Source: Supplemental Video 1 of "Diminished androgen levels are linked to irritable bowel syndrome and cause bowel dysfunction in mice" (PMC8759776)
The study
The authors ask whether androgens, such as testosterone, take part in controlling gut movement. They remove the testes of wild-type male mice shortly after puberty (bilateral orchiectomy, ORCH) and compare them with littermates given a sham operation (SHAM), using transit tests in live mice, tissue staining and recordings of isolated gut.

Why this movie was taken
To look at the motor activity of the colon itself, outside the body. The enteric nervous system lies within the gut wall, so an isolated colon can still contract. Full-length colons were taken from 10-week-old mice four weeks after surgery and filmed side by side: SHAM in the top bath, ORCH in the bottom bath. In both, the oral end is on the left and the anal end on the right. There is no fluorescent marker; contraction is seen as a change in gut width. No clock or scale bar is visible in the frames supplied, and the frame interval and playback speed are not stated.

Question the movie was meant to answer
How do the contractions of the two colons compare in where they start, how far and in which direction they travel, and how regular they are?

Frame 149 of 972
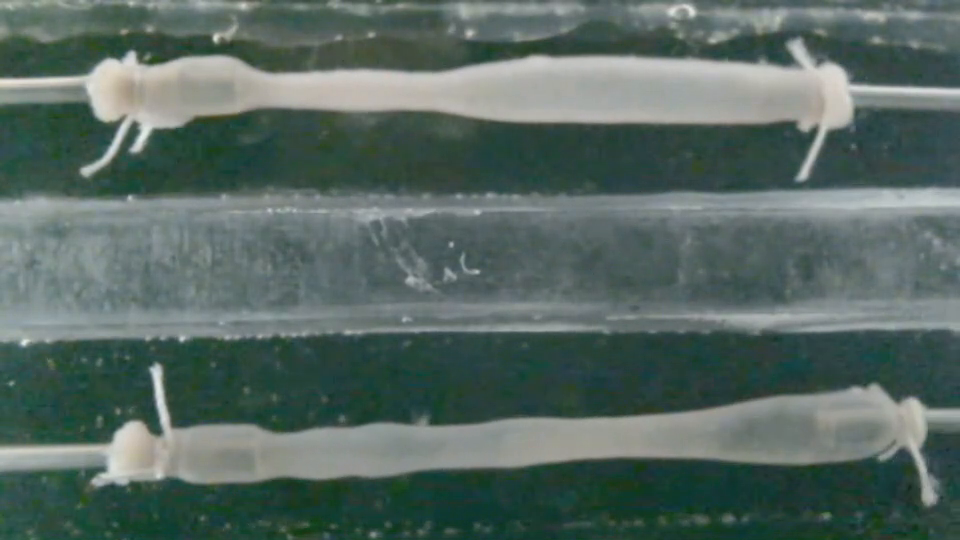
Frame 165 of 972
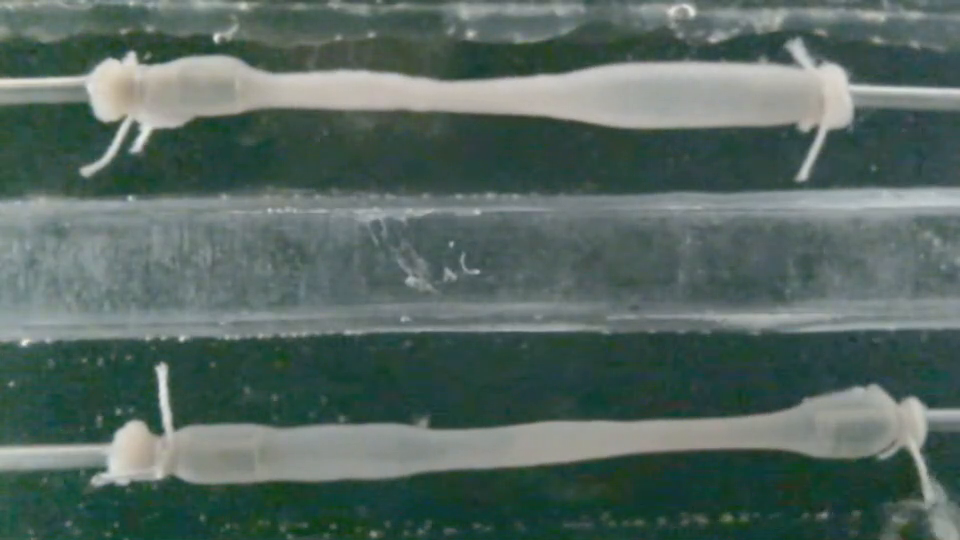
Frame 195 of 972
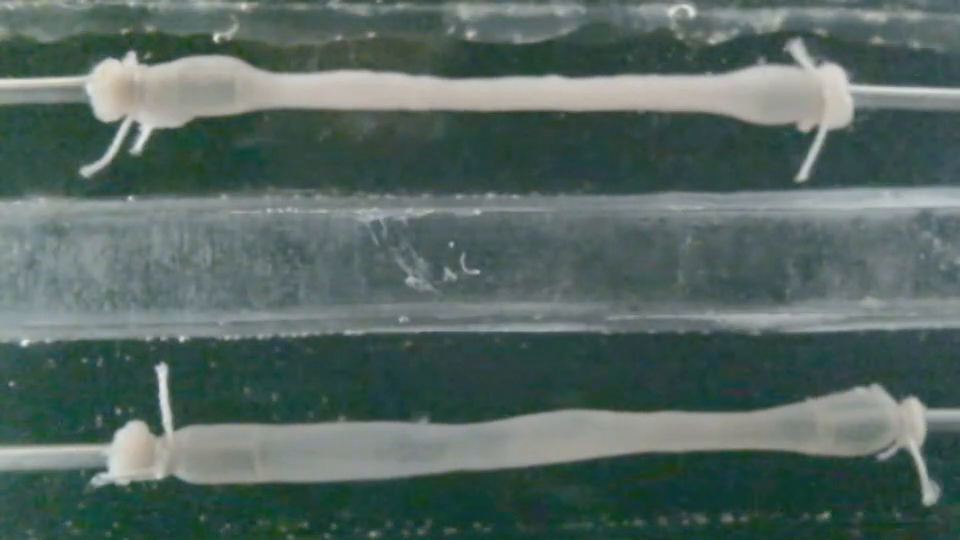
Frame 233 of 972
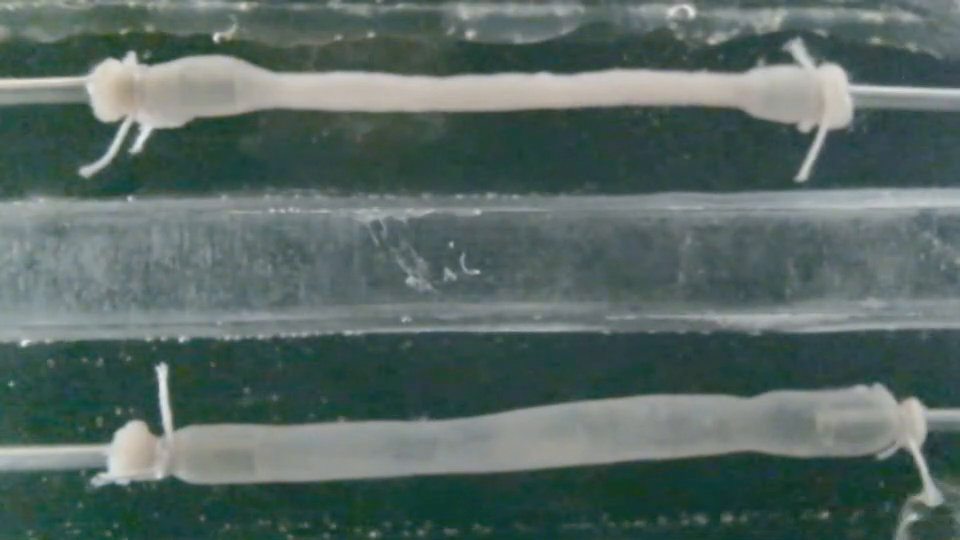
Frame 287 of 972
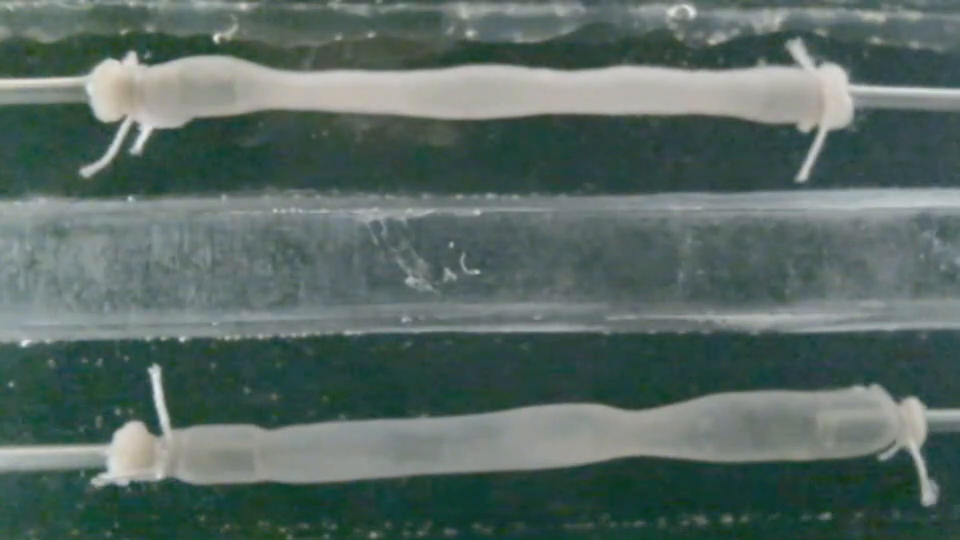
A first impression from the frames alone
Distal-first, proximal-second recruitment repeats in five ORCH episodes. Seen in frames: the distal or mid-colon constriction appears first (onsets about 121, 257, 409, 599, 841). The wall beyond the inlet tube then narrows roughly 10 to 30 frames later. Each zone, once formed, mostly edges anally or stays put, and the two never become one deep wave. Established knowledge: ascending enteric pathways excite muscle oral to a stimulus. Inference: recruitment order runs orally while each local contraction runs anally, so initiation order and propagation polarity look separable in this gut. The variable delay fits a loose link (ascending neurons, or fluid displaced orally) better than one conducted wave.

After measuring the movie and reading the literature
Far gut squeezes first, near gut follows
In the isolated colon of one castrated mouse, all five fully filmed bouts of deep squeezing began in the middle or far part and were joined a little later by a second squeeze near the inlet, an order already described in normal rat colon.

What cannot be settled comes first: this is one castrated and one sham colon, with no nerve block, cut or pressure record. The order of events can be measured; its cause and any link to castration cannot.

A colon kept in a bath usually propels content with a ring that starts near the oral end. In the castrated mouse's colon, 5 of 5 fully filmed episodes of deep contraction started in the middle or distal part (frames 117, 253, 405, 595, 839), and the wall beyond the inlet tube narrowed 20, 32, 6, 10 and 30 frames later. A second detector, run over the whole movie without preset episodes, gave the same order in 5 of 5 and no unpaired deep proximal contraction. Shuffling intervals reproduces the pairing in 0.25% of trials and circular shifts in 0.8%; allowing either order raises that to 4.4%.

Several results narrow the claim. Small proximal ripples come before the distal focus in 4 of 5 episodes, though such ripples also occur alone. Episode 3's delay is short, and episode 2's first focus relaxed before the main wave began. The proximal contraction travels anally in 3 of 5 episodes, and in those 3 it later joins the distal one, so the zones are separate at the start, not throughout.

Why does the inlet end follow? One wave conducted orally is excluded in episodes 2 to 5, because the wall between is spared at first. Displaced fluid is a fair rival: the proximal wall widens by up to 3.6 pixels before it contracts. But episode 3 began after less than 1 pixel, and in episode 5 stretch had already eased. An ascending nerve reflex should act first just oral to the ring. The best fit is one motor complex with two start zones under shared nerve drive, as long-range mouse recordings suggest (PMC8355373); that is inference.

In the sham colon 0 of 2 large waves began distally, and later distal rings drew no proximal reply. Its proximal gut was already narrow, so this control is weak.

The source paper reports irregular activity and fewer proximal-start waves; I did not find this order in the text and figures read. The pattern itself is known. Normal rat colon shows tandem contractions, including distal first and proximal about 13 seconds later, both moving anally (PMC3618275). What remains new is a repeated distal-first example in one orchiectomised mouse. Whether castration makes it commoner needs the authors' other recordings.

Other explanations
1. Fluid displaced orally stretches the proximal wall and triggers it (about 0.2 as main cause).
For: the proximal wall widens before it narrows: maxima +3.1, +2.9, +0.9, +1.5, +3.6 px in eps 1-5.
Against: no fixed stretch threshold (ep3 only +0.9; in ep5 stretch peaked at 853 and had eased to +2.0 by 867), and the same wall drifted over 3.6 px in quiet frames 505-580 without a deep contraction. It may still set the delay; relaxation ahead of the wave would look the same. Outlet-open test cannot be run.

2. Ascending excitatory reflex from the distal ring (about 0.15).
For: order, variable delay; PMC11937701 reports that distal mucosal stimulation evokes a contraction starting at the proximal end.
Against: a classical ascending reflex should act first just oral to the ring; in eps 2-5 the response is at the inlet end. Needs a cut or nicotinic block; not run.

3. Two rhythms coinciding or loosely phase-matched (about 0.08). Against: shuffles 0.25%, shifts 0.8%. For: order-agnostic shift 4.4%, 60-frame window 4.0%.

4. Edge-detection, drift or lighting artefact (about 0.02). Against: raw frames show it, two detectors agree (14, 34). Fixed seams near x417 (ORCH) and x310/360 (SHAM) do create false small events and were not counted.

5. Mounting effect (inlet lip, resistance at outlet) promoting distal-first foci: not excluded by any test here.

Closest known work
Nearest: PMC3618275 (opened), normal rat whole colon. 'Tandem contraction', seen in all colons, may start with 'the distal contraction followed by the proximal contraction (interval 12.7±7.0 s)'; both travel anally and the proximal one ends in mid colon. Same geometry, order and variable interval. Different: rat, normal animal, either order. What is left as new: five distal-first examples in one orchiectomised mouse colon.

PMC11937701 (opened): normal mouse colon, small distal contractions usually precede the large proximal-start wave; distal stimulation evokes a contraction from the proximal end. Same order; there the distal ones are small and run orally, here most are deep and run anally.

PMC3625748 (opened): wild-type mouse, 14% of CMMCs start distally, 20% in mid colon, 14% at two or three sites at once.

PMC8934436 (opened): calretinin-neuron loss makes about half of CMCs run distal to proximal; whole-wave reversal rather than two anal waves.

PMC8355373 (opened): long-range synchronous drive; 8% of evoked waves start in mid colon.

PMC7040375 (opened): mouse CMC shape depends on distension.

PMC3997013 (opened): my search words matched no passage, so it was not assessed.

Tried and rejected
Single wave conducted orally: rejected for eps 2-5, where the wall between is spared at first; not cleanly rejected for ep1, where mid-colon narrowing spread orally. Proximal-first hidden by threshold: rejected for deep contractions by two detectors, but small ripples do come first in 4/5. Unpaired deep proximal event: none found after frame 100. Fixed stretch threshold: not found. SHAM as negative control: inconclusive. Steady anal shift of the first focus: 3 of 4 steps only. Conversion to seconds: not possible from the frames. First chance tests used hand-read onsets and were replaced by automated ones. A check failed on array shape and was redone as a check. Search on androgen loss and colonic motor complexes returned no paper on this order.

